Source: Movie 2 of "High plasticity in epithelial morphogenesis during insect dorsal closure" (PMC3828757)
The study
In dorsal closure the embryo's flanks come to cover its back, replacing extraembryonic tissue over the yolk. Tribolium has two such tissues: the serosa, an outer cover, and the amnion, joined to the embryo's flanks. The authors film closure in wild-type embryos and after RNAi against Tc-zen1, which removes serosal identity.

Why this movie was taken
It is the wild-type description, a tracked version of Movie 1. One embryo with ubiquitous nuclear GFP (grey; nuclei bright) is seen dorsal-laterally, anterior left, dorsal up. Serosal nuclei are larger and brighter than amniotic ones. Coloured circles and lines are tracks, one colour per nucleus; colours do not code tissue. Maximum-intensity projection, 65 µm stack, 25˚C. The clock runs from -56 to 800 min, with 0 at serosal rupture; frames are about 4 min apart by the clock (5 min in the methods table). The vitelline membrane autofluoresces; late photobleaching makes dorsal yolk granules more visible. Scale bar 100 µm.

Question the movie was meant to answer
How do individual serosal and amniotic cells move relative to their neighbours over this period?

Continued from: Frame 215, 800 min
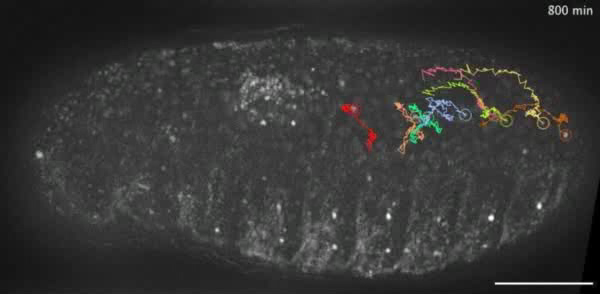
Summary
The serosa acts as a contracting cover that retreats onto the back. Intact at -56 min, it ruptures near 0 min and withdraws from the head in surges about 20 min apart, its front nuclei packing into a collar. Its posterior margin slips off the egg's rear pole at about 92–100 min, advancing 65–70 µm in 8 min, then snaps forward again, with a fold, at 112–120 min. By 208 min a dense dorsal disc remains; it shrinks in alternating phases of width and length. From about 460 min nuclei clump, and by 800 min a small, dim remnant is left. Sinking into the yolk is likely, as other work describes, but bleaching and projection prevent confirmation.

Small, probably amniotic nuclei come to cover the exposed yolk. Amnion beside the serosa probably stretches, is drawn forward between about 360 and 460 min, then partly relaxes. Meanwhile the flank's dorsal border climbs about 70–80 µm between about 130 and 540 min, with a pause around 280–340 min, so the amnion strip beside the disc narrows from roughly 80 µm at 280 min to 30 µm. The back is still open at 800 min. Actomyosin probably drives contraction, though it is unlabelled.

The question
The movie answers partly. Serosal cells move as a coherent sheet: from -56 to 92 min six neighbours end up about 85–95 µm away, rearward and dorsally, along near-parallel paths, keep their order and draw about 20% closer dorsoventrally. They then reverse forward through 128 min, with no evident exchange.

Probable amniotic nuclei, tracked from 128 to 800 min, mostly keep their order but move unequally: some neighbours nearly double their separation while others converge. Those near the tail go rearward and ventrally, whereas those beside the serosa later turn forward and dorsally (208, 392 and 800 min). This suggests uneven stretching, not mixing. Their identity is inferred, tracks are few, embryo rotation contributes, and no serosal nuclei are tracked within the late disc.

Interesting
First, the egg's contents move in rhythm. Withdrawal surges at about 8, 32, 52 and 72 min; from 116 to 340 min the flank jerks 2–5 µm rearward and recoils every 12–16 min, and the dorsal serosa sags about 10 µm with many of these twitches. They die out by about 360 min. Contraction waves at near-constant frequency, continuing after rupture, are reported in these membranes (PMC12538966). I am confident of the rhythm, but 4-min frames undersample each twitch and the driver, membrane or embryonic muscle, is open. Fast imaging with myosin and calcium reporters would tell.

Second, nuclei beside the serosa move forward at 392–460 min as the whole disc shifts forward, then partly return. Anterior tissue may pull, or yolk may flow. The reversal is clear; its driver is not. Ablating amnion ahead of the disc while tracking labelled yolk granules would separate these.

Third, very bright bodies lie in the flank at roughly one per abdominal segment (208, 392 and 800 min). They persist for hours, so they may be a specialised segmental cell type rather than brief cell deaths, although long-lived debris is possible. I am moderately sure of the pattern and unsure of identity. Caspase staining with oenocyte or tracheal markers would help.

